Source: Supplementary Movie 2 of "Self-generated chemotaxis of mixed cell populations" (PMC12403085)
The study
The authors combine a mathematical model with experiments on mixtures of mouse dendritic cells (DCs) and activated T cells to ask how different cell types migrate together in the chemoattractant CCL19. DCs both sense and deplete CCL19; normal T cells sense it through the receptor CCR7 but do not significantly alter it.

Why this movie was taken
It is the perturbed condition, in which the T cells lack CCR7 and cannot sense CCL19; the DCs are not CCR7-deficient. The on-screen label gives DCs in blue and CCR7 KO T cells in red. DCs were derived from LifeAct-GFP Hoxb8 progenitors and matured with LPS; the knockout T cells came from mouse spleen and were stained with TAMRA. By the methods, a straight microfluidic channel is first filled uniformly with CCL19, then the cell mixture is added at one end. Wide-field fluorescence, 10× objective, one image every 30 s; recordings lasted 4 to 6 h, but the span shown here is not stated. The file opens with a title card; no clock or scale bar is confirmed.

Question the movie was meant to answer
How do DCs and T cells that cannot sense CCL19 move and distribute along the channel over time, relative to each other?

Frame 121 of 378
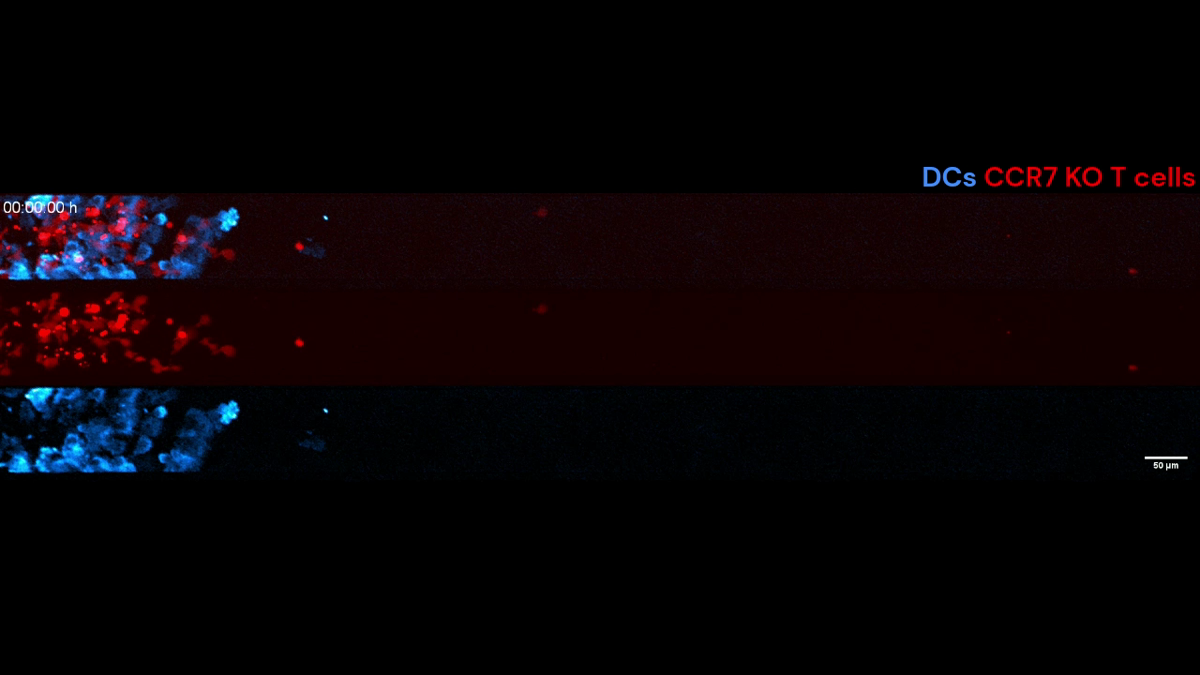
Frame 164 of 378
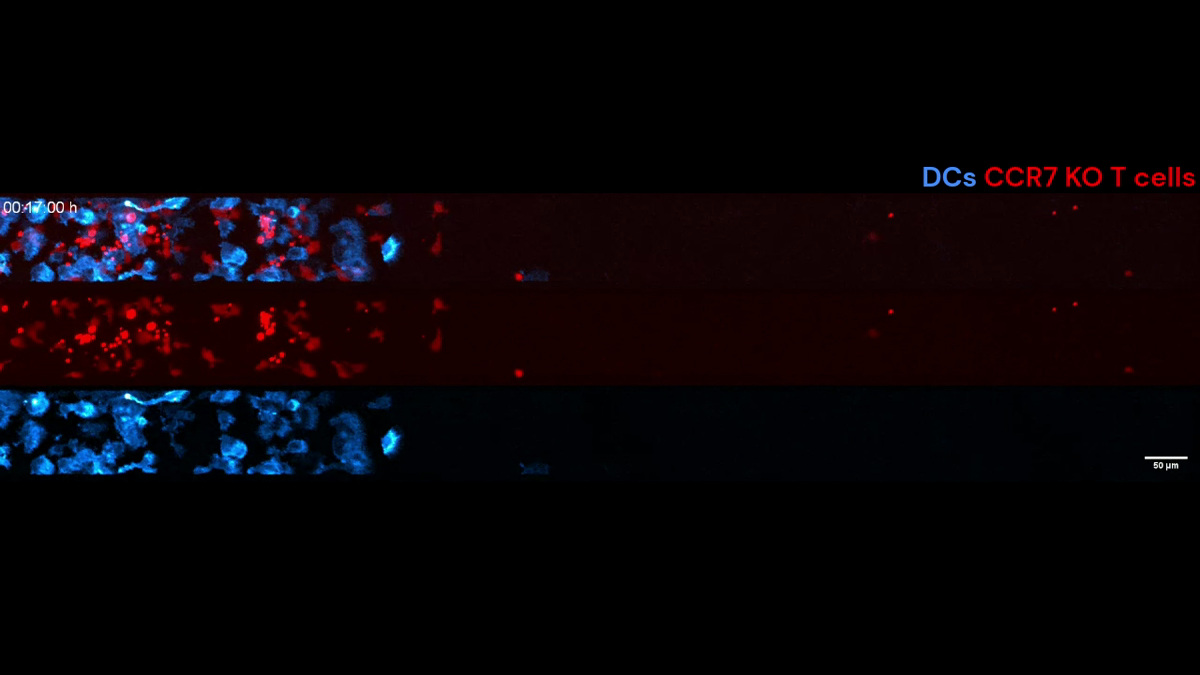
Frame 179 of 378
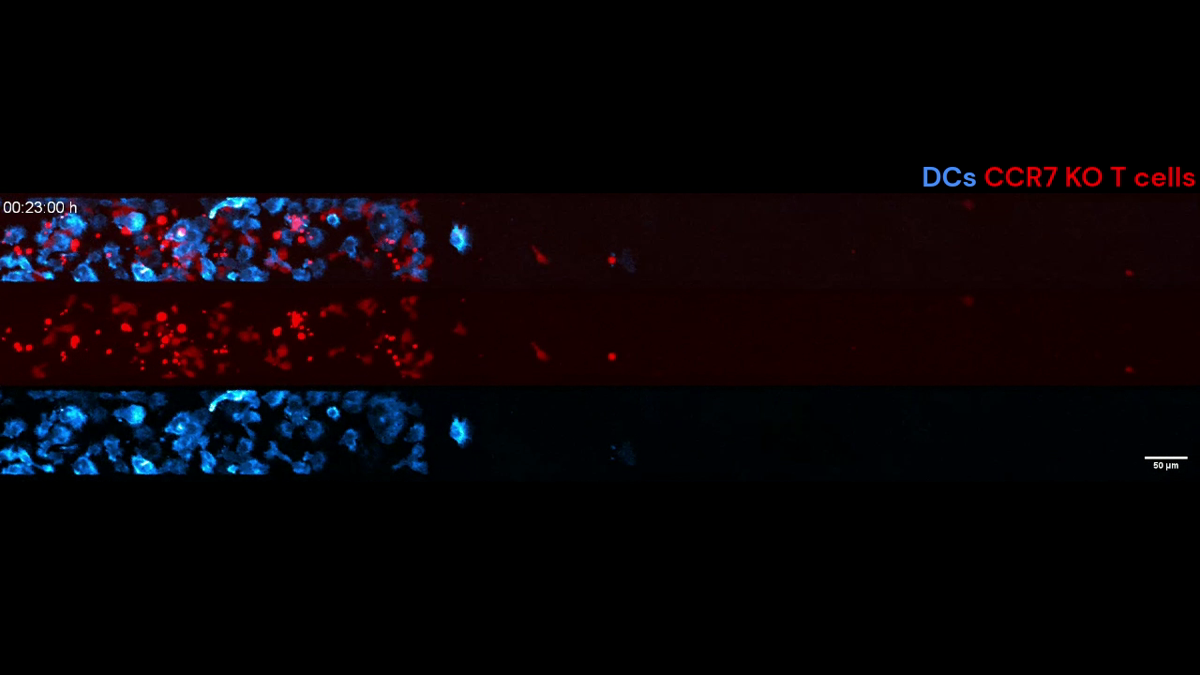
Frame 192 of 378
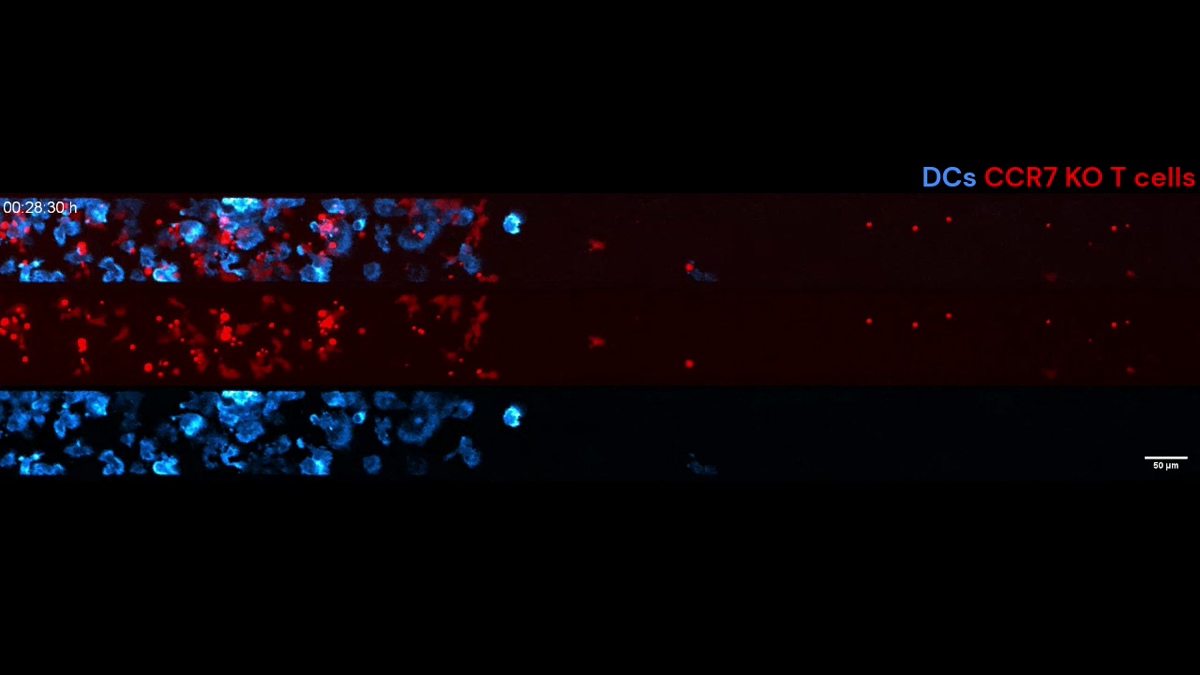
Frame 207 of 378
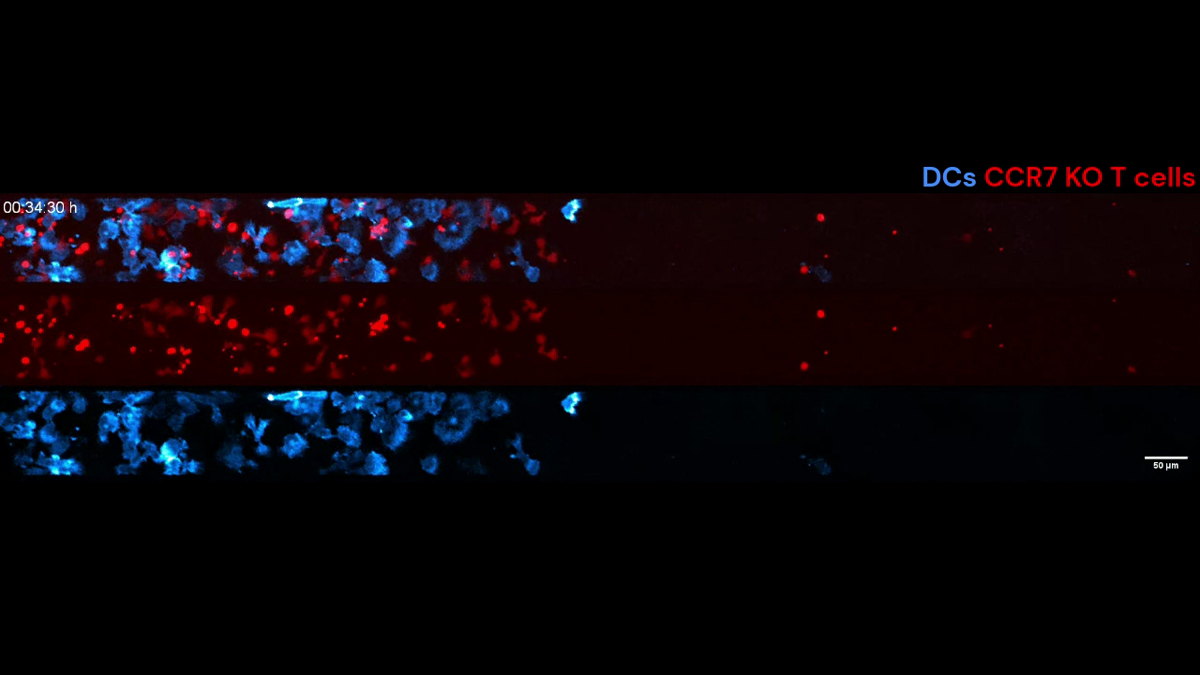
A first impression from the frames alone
The T-cell lag may come largely from rounded, possibly dying bodies and not from live crawling T cells. Seen: the TAMRA signal has two classes, compact bright round bodies and dimmer elongated, shape-changing cells. Late in the movie many round bodies sit near the loading end and in the crowded middle, while dim elongated cells reach the front and beyond. Inference: a TAMRA-weighted midpoint mixes live crawlers with stalled or carried bodies, so the late lag reported in the notes may partly reflect death or loss of motility. If live knockout T cells alone match the dendritic-cell distribution, loss of CCR7 had less effect on spread than it seems.

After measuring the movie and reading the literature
Bright round bodies do not explain T-cell lag
In one movie about half the red T-cell signal comes from bright compact bodies, some of which move along with dendritic cells, but leaving these bodies out does not remove the lag of the dim, shape-changing T cells.

Three tests the idea needs are missing: a viability dye, imaging in depth to show uptake, and CCR7-competent T cells stained the same way. Death, engulfment and cause are therefore untested, and everything measured comes from one movie.

The first reader saw two kinds of object in the red T-cell channel and proposed that the late lag of knockout T cells comes largely from bright, round, possibly dying bodies. The two kinds are real. Peak brightness splits into two groups, the bright bodies are rounder on average, and they hold about half the red signal.

The proposed consequence is not supported. After 75 minutes all red signal trails the dendritic-cell mean by 74 um, and dim cells alone by 67 um. Counting objects, the lag is 40 um for all and 56 um for dim cells. Dim tracks that are clearly moving trail by 99 um. Two results cut the other way: the most elongated dim cells trail by only 24-39 um, so poor motility may add something, and single-frame lags are not statistically firm.

Tracks are firmer. Dim-cell drift falls from 6.7 um/min (48 tracks) to 2.0 (96 tracks), while dendritic cells stay near 6 in the last third. The fall remains when early and late tracks are compared within the rear or the leading half. Bright bodies in the leading half also slow, so slowing is not peculiar to dim cells. Loss of guidance through CCR7 is the expected cause, but it is inferred.

Bright bodies are not simply stalled: 172 of 199 tracks move forward, and 98 of 199 stay over dendritic-cell signal, against 18 of 214 dim tracks. Their motion follows local dendritic-cell motion more than matched shuffles do, with 51 of 102 tracks agreeing closely. The other half do not, and their average drift is below that of dendritic cells. One cluster rides a large dendritic cell from 250 to 911 um and pulls the red mean forward by up to 40 um. Mature dendritic cells are known to engulf apoptotic T cells; whether that happens here is untested.

The paper's Fig. S7, from three experiments, shows T cells first ahead and then behind after about 60 minutes, and this movie agrees. It does not separate the two classes in the passages read. The other two movies lack a distinct bright round class but used a different label.

What remains is a caution: intensity in this movie mixes two populations that move differently, yet the late lag does not depend on the bright one.

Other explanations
(a) First reader: lag comes largely from dead round bodies. Against: removal changes it by 7 um weighted, and increases it by count; moving dim tracks lag -99 um. For: axis ratio <0.6 subset lags 24-39 um, and bright bodies have the largest weighted lag (-87). About 12% as main cause; a minor part is possible.
(b) Bright bodies are viable, rounded, heavily stained T cells on DCs. Against: many are small fragments gathered on one DC. Not excluded; about 25%.
(c) Staining or display effect only. Clipping is present, but classes differ in drift and in link to DCs; about 8%.
(d) Red bleeding into blue makes the overlap. Against: isolated bright bodies show no blue counterpart and motion follows DC texture; about 3%.
(e) Late influx at the left edge, or general late slowing of all cells. Influx cannot explain the drop in track drift; general slowing is partly supported by bright lead tracks, but DC tracks hold near 6 um/min in the last third.

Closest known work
PMC12403085 (source, opened): same lag and crossover by signal intensity; no split by class. 
PMC3499560 (opened), nearest for uptake: mouse mature DCs rapidly engulf apoptotic activated T cells within 2 h of co-culture; no migration or distribution measured. 
PMC8033042 (opened by keyword): human T cells respond mainly with undirected movement to CCL19 while DCs chemotax; imposed gradient, under agarose; no dead-cell handling in the passage returned. 
Left as new: only the measured split of the T-cell signal and the co-movement of bright bodies with a migrating DC stream, in one movie. Searches found no direct match.

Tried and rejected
Lag explained by bright bodies: removal changes it by 7 um. Round bodies stalled: 172 of 199 tracks move net forward, and 16% of bright track time has |vx|<1 um/min against 9% for dim. All bright bodies carried: rejected, only 51 of 102 tracks agree with DC motion and their drift is below DC drift. Slowing special to dim cells: rejected, bright lead tracks slow too. Co-movement as a shared position or time trend: tested by matched shuffle and not enough to explain r=0.37. Duplicate frames dropped, 190 of 237 unique. A bright fixed spot near the right edge was masked. Brightness mixture fit favours two components in all three movies, most strongly here, so not used alone.

